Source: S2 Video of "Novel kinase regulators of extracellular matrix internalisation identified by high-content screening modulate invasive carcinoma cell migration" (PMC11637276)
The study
The authors examine how cancer cells handle the extracellular matrix they sit on, using dye-labelled matrices, a kinase and phosphatase siRNA screen, inhibitors and migration assays, and ask how matrix handling relates to cell movement.

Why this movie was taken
It follows untreated MDA-MB-231 cells (human triple-negative breast cancer line) on a 2D layer of 1 mg/ml collagen I. The collagen carries two dyes: NHS-fluorescein (green), which shows the collagen and is dimmed by acidic surroundings, and pHrodo (magenta), which gets brighter as its surroundings become more acidic. No separate label for cell outlines or nuclei is described. Cells were allowed to adhere for 30 min before filming. Single panel, live imaging on an Airyscan microscope with a 63× oil objective, one frame per minute for about 5 h; the printed clock runs from 0 to 299 min. Scale bar 20 µm.

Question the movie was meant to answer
What happens to the green and magenta collagen signals over time, where and when do any changes occur, and how do they relate to any cell movement?

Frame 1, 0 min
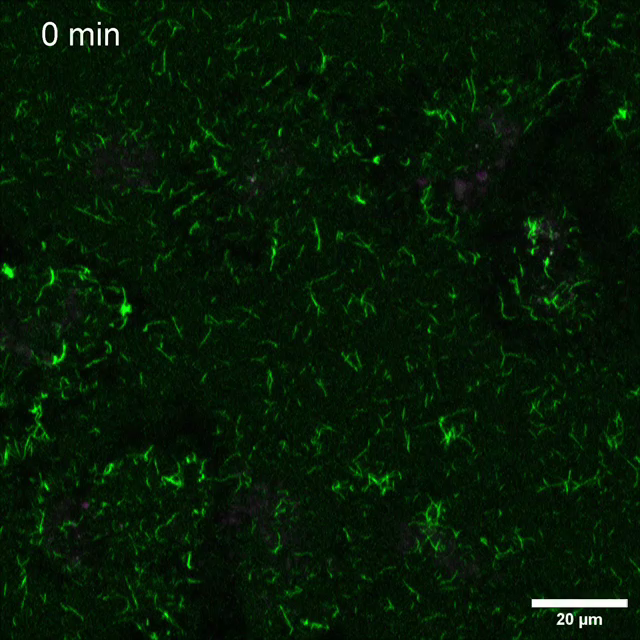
MDA-MB-231 cells have had about 30 minutes to attach to a thin layer of fibrillar collagen I and are only beginning to handle it. Known from other work, such cells grip collagen through integrins such as α2β1, pull on fibrils with actomyosin, cut them with surface proteases such as MT1-MMP, and can internalise collagen and send it through endosomes to acidic, protease-rich lysosomes. The two dyes on the collagen separate these fates: fluorescein reports collagen at near-neutral pH and dims in acid, whereas pHrodo brightens there. Matrix that is pushed or pulled should keep its fluorescein, while matrix that is swallowed should reappear as pHrodo-bright vesicles inside cells.

For now almost all the collagen is extracellular, a mesh of short, scattered fluorescein-labelled fibrils with very little pHrodo signal. Faint pHrodo haze in several cell-sized patches, with a few brighter spots, probably marks the unlabelled cells and perhaps their first uptake, though some could be autofluorescence or background. Around some patches fibrils are clumped or curved, beside areas of weaker fluorescein, so the cells may already have gathered nearby collagen; uneven coating or focus could also explain this. A single frame cannot show movement.

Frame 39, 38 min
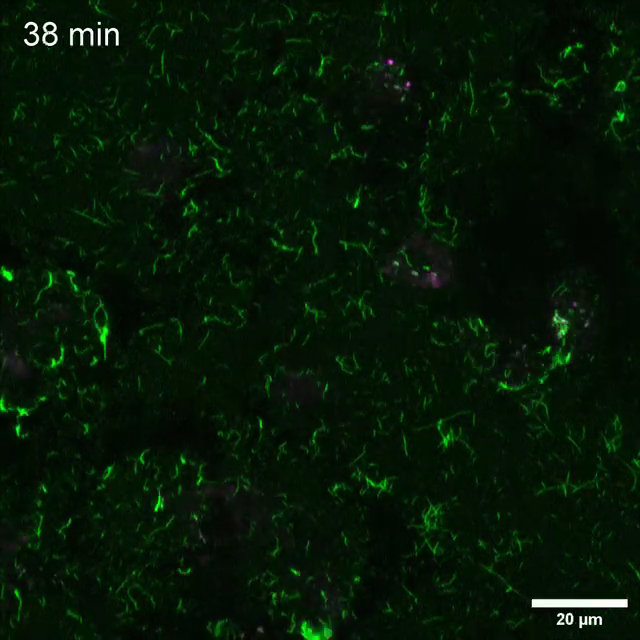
The cells are now visibly remodelling the collagen and moving as they do so. At the right, one cell shifts about 15 µm and gathers fibrils into a curved bundle along its advancing side, while the fluorescein-poor area behind it and its neighbour widens. This growth weakens the earlier idea of uneven coating there, although part of the area was already dark at the start. The stripped ground shows no matching pHrodo, so fibrils were probably dragged away by integrin-linked actomyosin pulling, perhaps with surface proteolysis. At the left, a fibril knot is drawn inward but keeps its fluorescein, again suggesting extracellular traction.

Uptake has probably also begun. The neighbouring cell travels roughly 20 µm carrying spots with both dyes and pHrodo-rich ones, consistent with collagen at different stages of acidification. Farther up, brightening pHrodo spots move tens of micrometres, mainly after about 20 min, probably as cargo of one fast-migrating cell. Collagen away from cells changes little.

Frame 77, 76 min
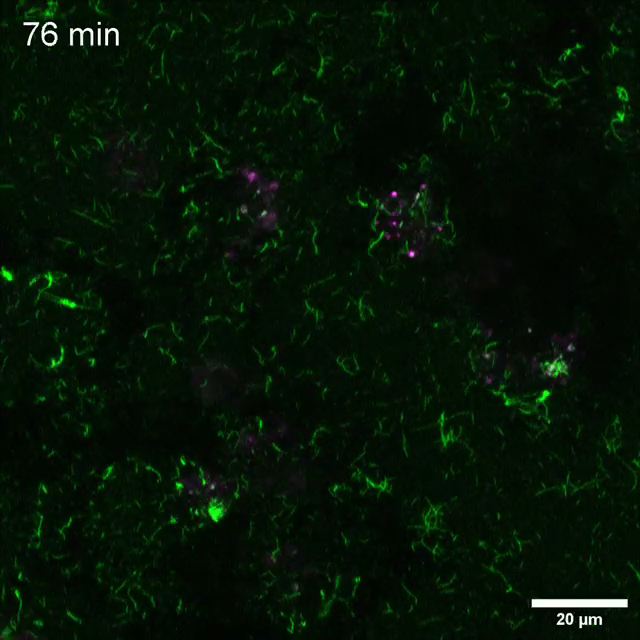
The cells now appear to be swallowing and acidifying collagen while still dragging it. The upper cell migrates about 30 µm, mostly between 44 and 63 min, then nearly stops. As it slows, its few pHrodo spots become roughly ten, scattered among curved fibrils that still carry fluorescein. This strengthens the uptake reading: probably local fibrils are being taken in and delivered to acidic endolysosomes, although vesicles moving into focus could add to the count. The mixed-spot cell covers over 30 µm, with a burst from about 51 to 63 min, and takes its cargo along, as expected for vesicles inside a cell.

Traction continues too. Near the bottom, a dense collagen clump travels about 30 µm just behind a faint pHrodo haze, probably the cell body, so it is likely towed at the rear. It stays fluorescein-bright, so most of it is not acidified, even as small pHrodo spots appear beside it. At the left, a knot is pulled into a straight bundle without pHrodo gain. The right-hand pair keeps compacting its bundle while gaining pHrodo spots.

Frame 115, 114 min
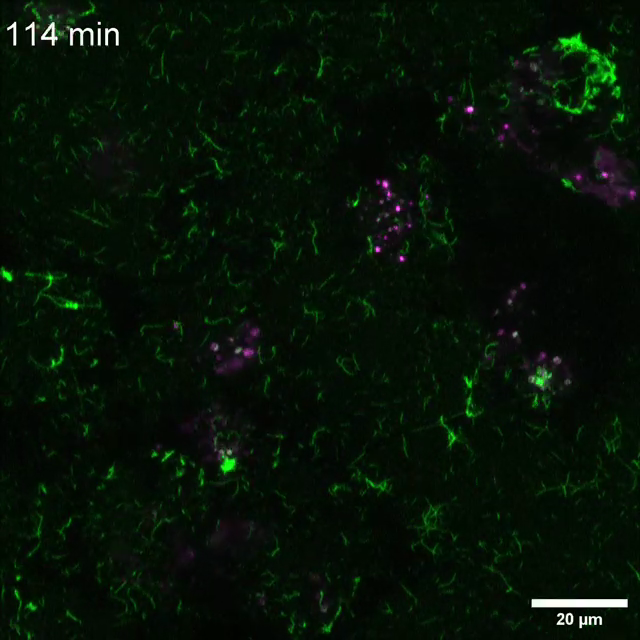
The cells now differ in what they do with collagen: some carry acidified cargo, while others hoard fibrils outside. The mixed-spot cell lingers until about 89 min, then travels roughly 30 µm. Its rear pHrodo spot lags, then catches up by 108 min, suggesting elongation followed by rear retraction. Fibrils along its path largely persist, so it can migrate without stripping the matrix wholesale. The upper cell stays put as its pHrodo spots rise modestly, consistent with continued delivery to acidic compartments.

From about 89 min, fluorescein-bright collagen builds up in the upper right beside a faint pHrodo haze, becoming a dense ring by 108 min. It probably reflects traction by an incoming cell, with some collagen dragged from outside the field. A strongly pHrodo-positive cell also enters nearby.

The right-hand pair separate and split their bundle. One cell leaves its share behind; the other compacts its share amid mixed-dye spots, probably early uptake. The lower clump moves about 10 µm, mostly before 89 min, then stalls, still largely unacidified.

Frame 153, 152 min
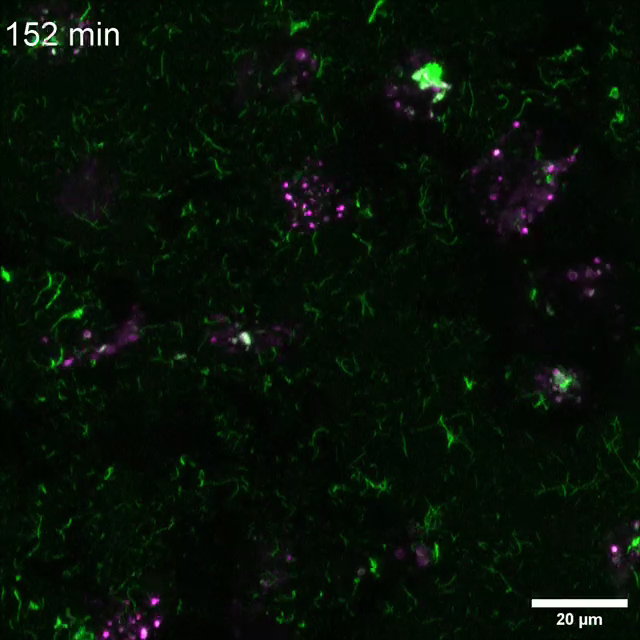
The cells now carry gathered collagen into acidification, and they do it while moving. The lower clump shows this best. Its stall was only temporary: it travels about 25 µm upward, mostly by 139 min, while its area halves and its pHrodo-to-fluorescein ratio rises about fivefold across the whole clump, starting near 116 min. It now sits amid the cell's haze instead of trailing behind it. Tight packing on the surface would brighten both dyes alike, so the clump has probably been engulfed and acidified, after more than an hour of being towed unacidified.

The upper-right ring is swept about 25 µm between 120 and 127 min and compacted by 133 min, as expected for rapid actomyosin contraction. The clump then stays put, still strongly fluorescein-positive, while pHrodo rises at its edge, so uptake appears to follow gathering.

The upper cell resumes migrating, carrying many pHrodo spots about 15 µm and leaving nearby fibrils behind. The mixed-spot cell elongates and travels nearly 30 µm.

The bundle thought abandoned by one right-hand cell is largely lost around 133 min, as fluorescein-bright fragments appear trailing that cell; it probably towed some away after all.

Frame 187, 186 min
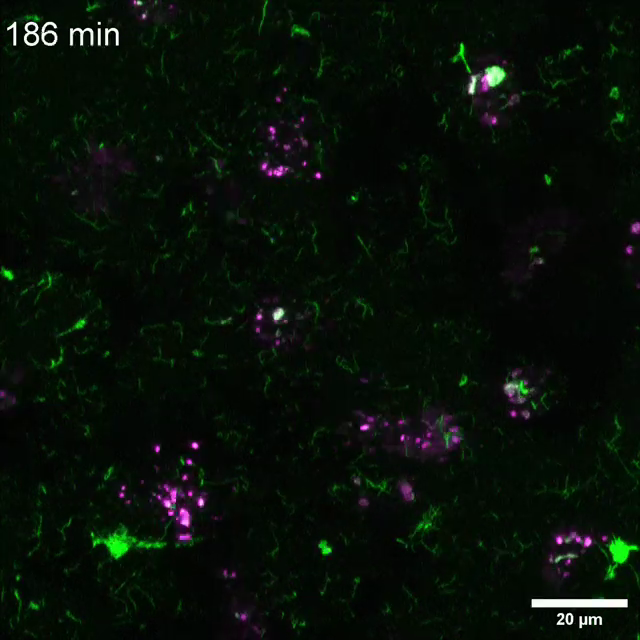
The cells combine three activities: migrating with acidified cargo, towing hoarded collagen and converting some of it to pHrodo-positive material. At the lower left, a cell loaded with pHrodo spots moves about 25 µm, while a large clump follows at its rear, ending joined to it by a thin collagen strand. The clump keeps strong fluorescein, so it is probably extracellular and under actomyosin tension. A cell entering at the lower right pulls a similar mass, visible from about 175 min.

The upper-right collagen mass rounds up and pHrodo increases within and beside it as it moves about 12 µm, supporting gathering followed by uptake, though surface-bound collagen remains possible.

The fastest cell covers over 50 µm, mainly by 180 min, carrying pHrodo spots throughout, so an acidified load does not prevent rapid migration. The upper cell instead moves back and forth. A trailing pHrodo spot meets a fibril knot that is largely gone by 186 min; local pulling, uptake or cleavage could explain the loss.

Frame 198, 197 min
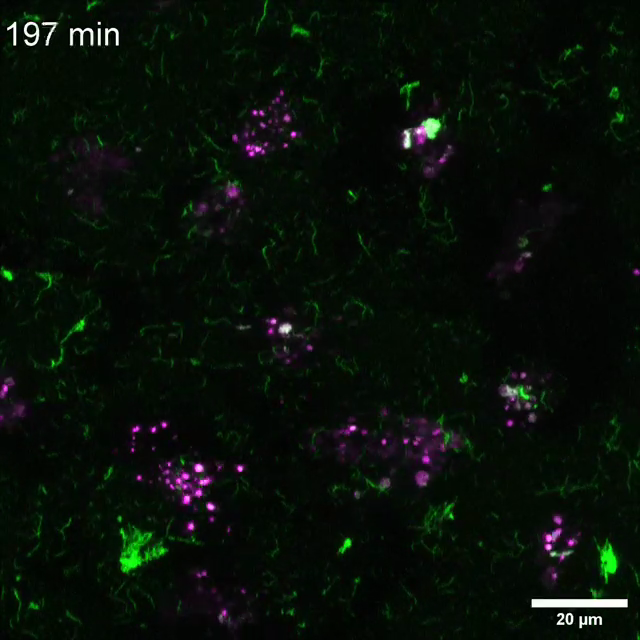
The cells keep towing collagen they have already gathered, although one link between cell and matrix now appears to give way. The upper-right cell moves about 17 µm, nearly all before 193 min, then pauses. Its fluorescein-bright mass, a mixed-dye rod and the pHrodo-positive material between them keep their arrangement, so they travel as one load, inside the cell or held tightly on its surface. A fibril trails this load and is dragged about 14 µm by 193 min, staying 8–10 µm behind throughout. It pauses when the load pauses, so the fibril is probably still attached through the cell's rear.

The lower-left clump loses its strand while the pHrodo-rich cell advances, leaving a looser, frayed mass. This supports the idea that the strand carried tension, though cleavage could also have freed it. The clump shows no pHrodo gain.

The upper cell drifts about 6 µm with more distinct pHrodo spots, suggesting continued acidification, though focus may contribute. A faint neighbour below it also gains pHrodo, by acidification or by moving into focus.

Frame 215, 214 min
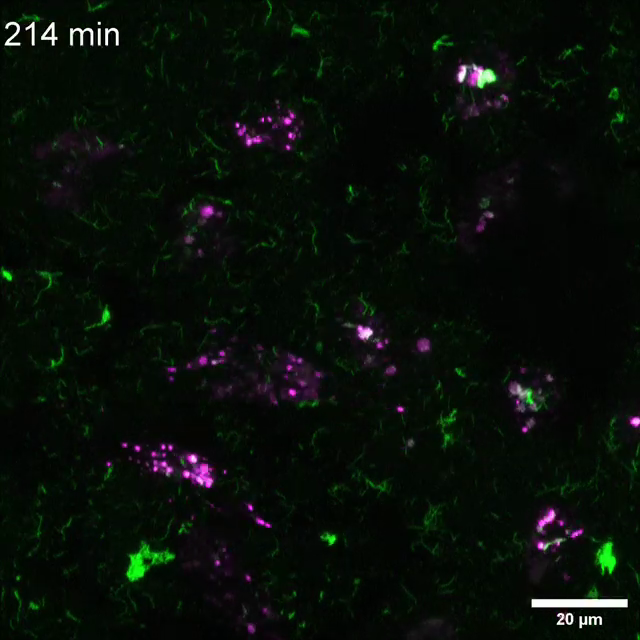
The cells now migrate in bursts, carrying acidified cargo and dragging collagen. The upper-right cell moves its compact load about 15 µm, roughly half of it between 206 and 208 min, then pauses. Its trailing fibril moves about 11 µm the same way, mostly in the same burst, as expected if it is still tethered. The cell that took in the lower clump now carries it as one compact mixed-dye spot; it is the mixed-spot cell from here on, since the earlier one has drifted to the field's edge. It advances about 17 µm, with a step near 10 µm between 208 and 211 min. Its trailing rod ends closer to the main spot, consistent with rear retraction, and that spot still gains pHrodo relative to fluorescein.

The large lower-central cell travels almost 30 µm. One pHrodo-bright body separates from its haze yet keeps moving, so it may sit in a thin tail, belong to another cell or be shed. At the left, a stretched collagen strand parts and its knot shifts toward this approaching cell, perhaps pulled by an unseen protrusion.

The lower-left pHrodo-rich cell elongates, while the frayed clump recompacts without pHrodo gain, so renewed pulling, perhaps by the faint neighbour, is likelier than uptake.

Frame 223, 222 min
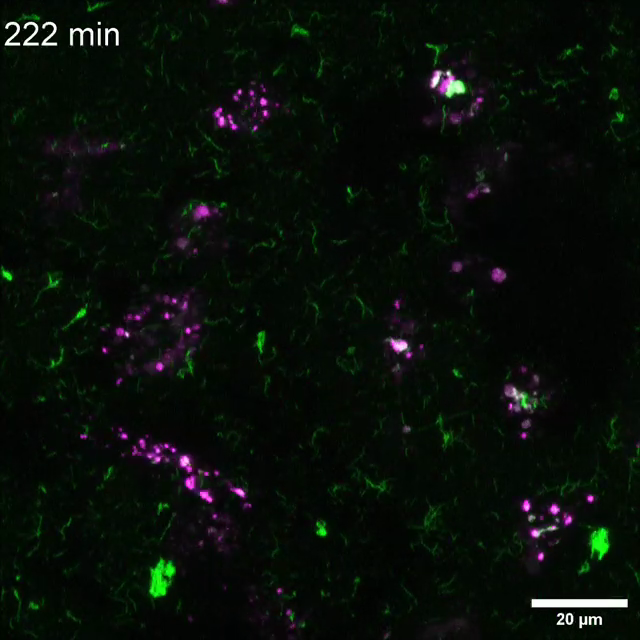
The large lower-central cell shows that rear release paces its movement. After stretching, it draws out a thin tail lined with pHrodo spots at 215 min. Within the next minute the tail is gone and the cell body has moved about 17 µm and rounded up, its acidified spots still on board. Adhesions at the back probably detached under actomyosin tension. Some fluorescein-bright fibrils stay at its rear. A clump behind it moves about 7 µm away between 217 and 222 min at a fairly steady 1–2 µm per minute; recoil should be fast and then fade, so a pull by an unseen cell fits at least as well.

The knot ahead of this cell moves about 5 µm away as its edge arrives, so pushing or recoil now fits better than the pull I suggested earlier. Two round pHrodo bodies travel the opposite way, probably in another cell or shed.

The lower-left pHrodo-rich cell retracts, then re-spreads its trailing spots. The lower-left and lower-right collagen masses shift 4–5 µm without pHrodo gain, so they remain largely unacidified. The upper and upper-right cells carry their loads 6–7 µm.

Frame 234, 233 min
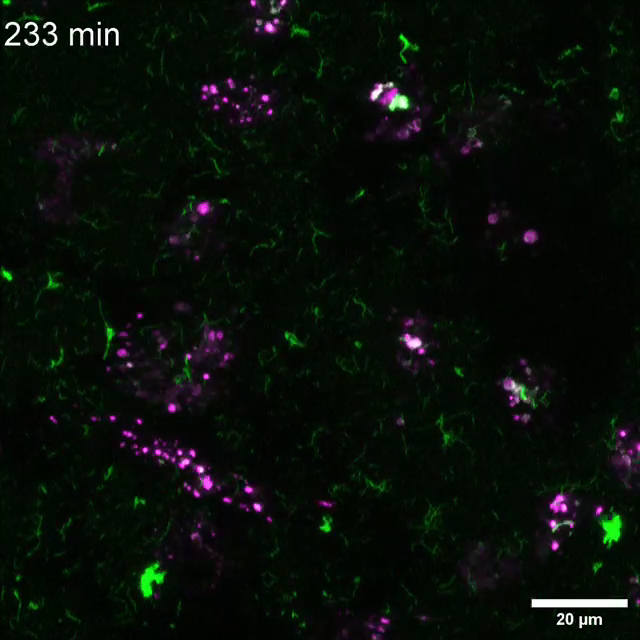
The cells keep coupling migration to matrix displacement, and the sequence shows slack in that coupling. The upper-right cell carries its mixed load about 12 µm, mostly by 226 min. Its fibril follows by about 6 µm, mainly after the load slows, as if a compliant tether or retracting rear transmits the force.

The large lower-central cell re-spreads towards the knot until about 228 min, then withdraws that edge. The knot moves 5–6 µm with it, mostly between 228 and 230 min, and ends beside the cell, so this contact now pulls. The clump that left its rear side moves a further 6 µm away by 228 min at nearly the same steady pace as before. That favours traction by an unseen cell over recoil. Between cells, a fibril slides to join another without nearby pHrodo, perhaps moved by an unseen protrusion.

The lower-left pHrodo-rich cell shortens until 226 min, then elongates to about 50 µm with vesicles strung along it. The two round pHrodo bodies travel 10–12 µm while keeping their spacing, favouring cargo in one cell over shed debris. Both large collagen masses remain largely unacidified.

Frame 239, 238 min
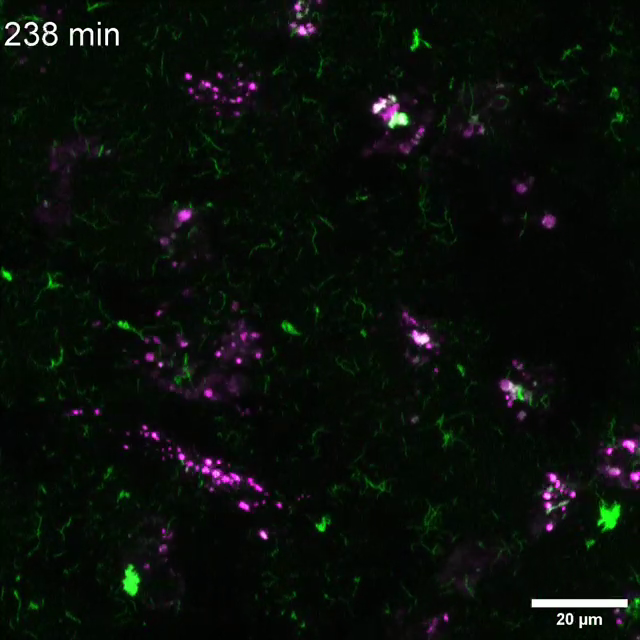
The lower-left collagen clump has begun to acidify. From about 235 min its pHrodo rises across the whole mass, more than doubling relative to fluorescein by 238 min, while it shrinks by about a fifth and moves about 4 µm with the faint neighbour. That cell has probably just engulfed a mass several micrometres across. In other work, macropinocytosis inhibition strongly reduced collagen I uptake by breast cancer cells [PMC13358726].

The pHrodo-rich cell shows how mobile acidified cargo is. Its bead-like spots stay strung along a narrow axis while the main cluster shifts only about 4 µm, yet a bright spot at the advancing tip lies nearly 15 µm further out at 236 min and back near the cell by 238 min. If it is a single vesicle, that pace fits microtubule-motor transport through a thin protrusion, although different vesicles could be involved.

The large lower-central cell moves about 6 µm, and the knot follows about 4 µm, stretching into a strand aimed at it, so the contact keeps pulling. The upper-right load and its fibril shift apart, suggesting slackened or lost contact. The two round pHrodo bodies again keep their spacing, and a faint fibril moves with them, strengthening the single-cell reading.

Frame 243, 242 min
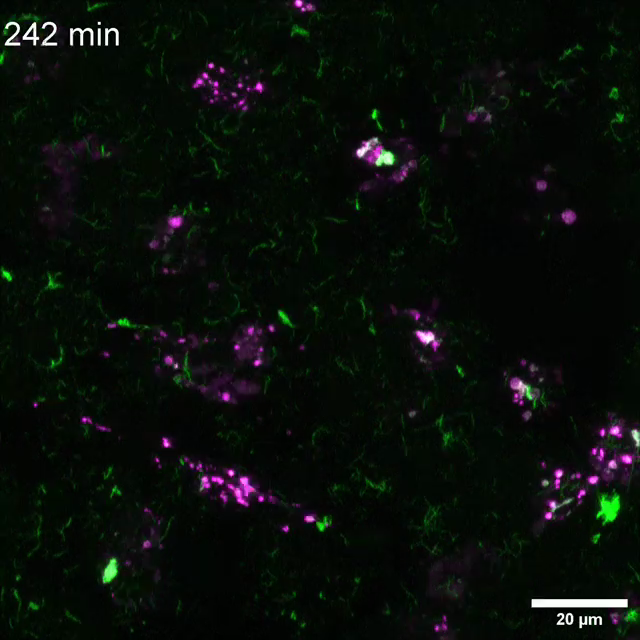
The faint neighbour keeps converting its clump: while the two move 4–5 µm together, pHrodo climbs further, relative to fluorescein by over half again, and the clump's area falls by almost a third. Acidification spreads through the whole mass rather than in separate spots, as expected for one large compartment around it.

The upper-right cell shows that its link to the trailing fibril was slack, not broken. The cell carries its compact mixed-dye load about 9 µm, mostly by 240 min. The fibril covers about 18 µm in the same period, much of it in two steps of 7–9 µm, closing the gap to the load from roughly 16 to 7 µm. I should therefore drop the suggestion that contact was lost: a stretched tail probably shortened by actomyosin contraction and reeled the fibril in. The fibril shows no pHrodo gain, so this is still traction. Ahead of the cell, a short fibril turns toward it, perhaps caught by an unseen protrusion.

In the lower-left pHrodo-rich cell, the main vesicle cluster compacts while spots extend to a fluorescein-bright knot, which barely moves. One spot appears beyond the knot at 239 min only, again suggesting fast transport in a thin process. The paired pHrodo bodies advance about 4 µm with their spacing preserved.

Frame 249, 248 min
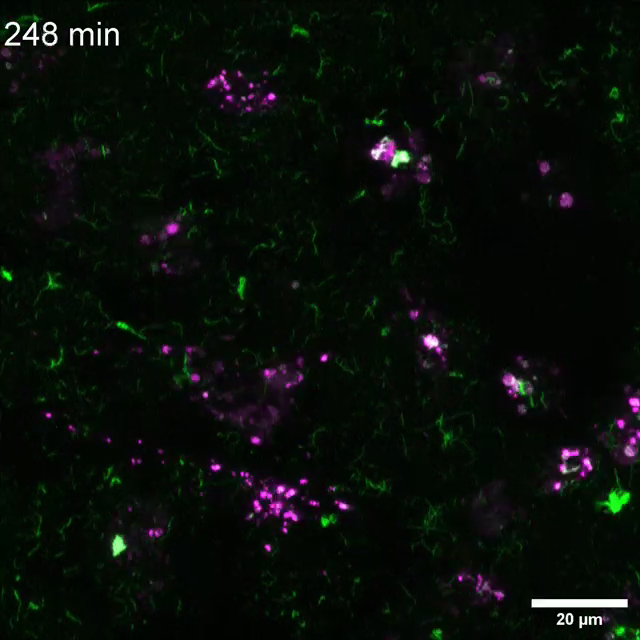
The lower-left pHrodo-rich cell re-spreads around its acidified cargo. Its compact vesicle cluster loosens into a star shape and shifts about 8 µm forward, while trailing spots stay strung out behind, so much of the cell body advances before its tail clears. One spot reaches about 10 µm past the fluorescein-bright knot at 245 min, then spots lie closer again. Others appear along a new sideward direction, fitting transport into thin, exploratory protrusions. The knot barely moves, so reaching it does not mean pulling it.

The faint neighbour carries its clump 5–6 µm as acidification goes on: pHrodo gains another 40% while the clump shrinks to under half its size before the rise began. It stays fluorescein-bright, so it is now a mixed-dye body.

The large lower-central cell backs away about 8 µm. The clump on its former rear side moves about 11 µm roughly the opposite way and turns; a pale spot nearby hints at an unseen cell doing the pulling.

At the right, one cell moves 6–7 µm as its pHrodo spots draw into a ring around a fluorescein-bright strand, consistent with collagen held or being engulfed but incompletely acidified.

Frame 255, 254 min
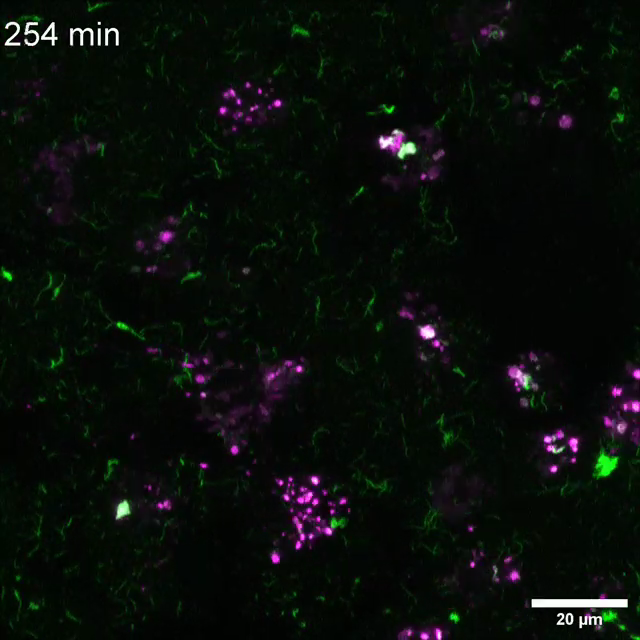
The lower-left pHrodo-rich cell completes the rear retraction anticipated in the last note. Its roughly 40 µm row of trailing spots shortens over several minutes and is nearly gone by 254 min, while the main cluster advances about 7 µm and fans out. This fits rear adhesions releasing and contractile tension drawing the tail and its acidified vesicles back toward the body, although some spots may have left focus.

Near the right edge, the large collagen mass moves about 8 µm toward the pHrodo-rich cell beside it. A thin strand pointing that way appears at times, consistent with towing, and the mass gains no pHrodo. The ring-shaped cell holds a shortened, curved fluorescein strand among more separate pHrodo spots, suggesting continued engulfment, although folding could also explain it.

The short fibril left near the large lower-central cell and its pale companion spot both travel about 11 µm, strengthening the case for an unseen cell. The paired pHrodo bodies cover about 15 µm together, again behaving as one cell's cargo. The faint neighbour carries its clump 7–8 µm while the clump's pHrodo rises more slowly, by about a quarter, so acidification is nearing completion.

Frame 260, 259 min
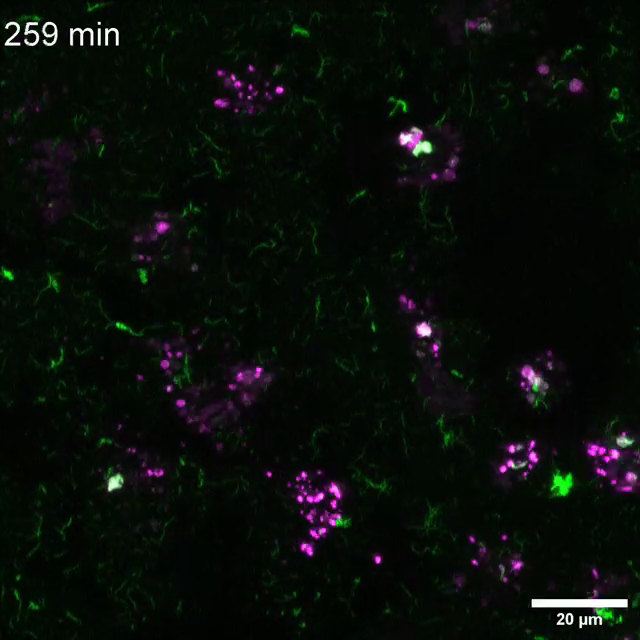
The ring-shaped cell now looks like the one towing the large collagen mass near the right edge. Cell and mass travel 9–10 µm the same way with their spacing kept, while the neighbouring edge cell heads in another direction; the tow I attributed to that pHrodo-rich neighbour should probably go to the ring-shaped cell. The mass still gains no pHrodo, so it remains largely unacidified. The edge cell brings a mixed-dye body into view, probably incompletely acidified collagen.

A faint cell with hardly any pHrodo cargo shifts about 20 µm toward the mixed-spot cell, mostly between 257 and 258 min, leaving most nearby fibrils behind. If this is one cell, a heavy acidified load is not required for rapid movement.

The lower-left pHrodo-rich cell pulls in its trailing spots while others appear beyond the knot at 256 min, again fitting fast transport in a thin protrusion. The large lower-central cell retracts a corner and moves about 8 µm. The short fibril and its pale companion move 10 µm to a faint pHrodo cell's border, making that cell a candidate carrier.

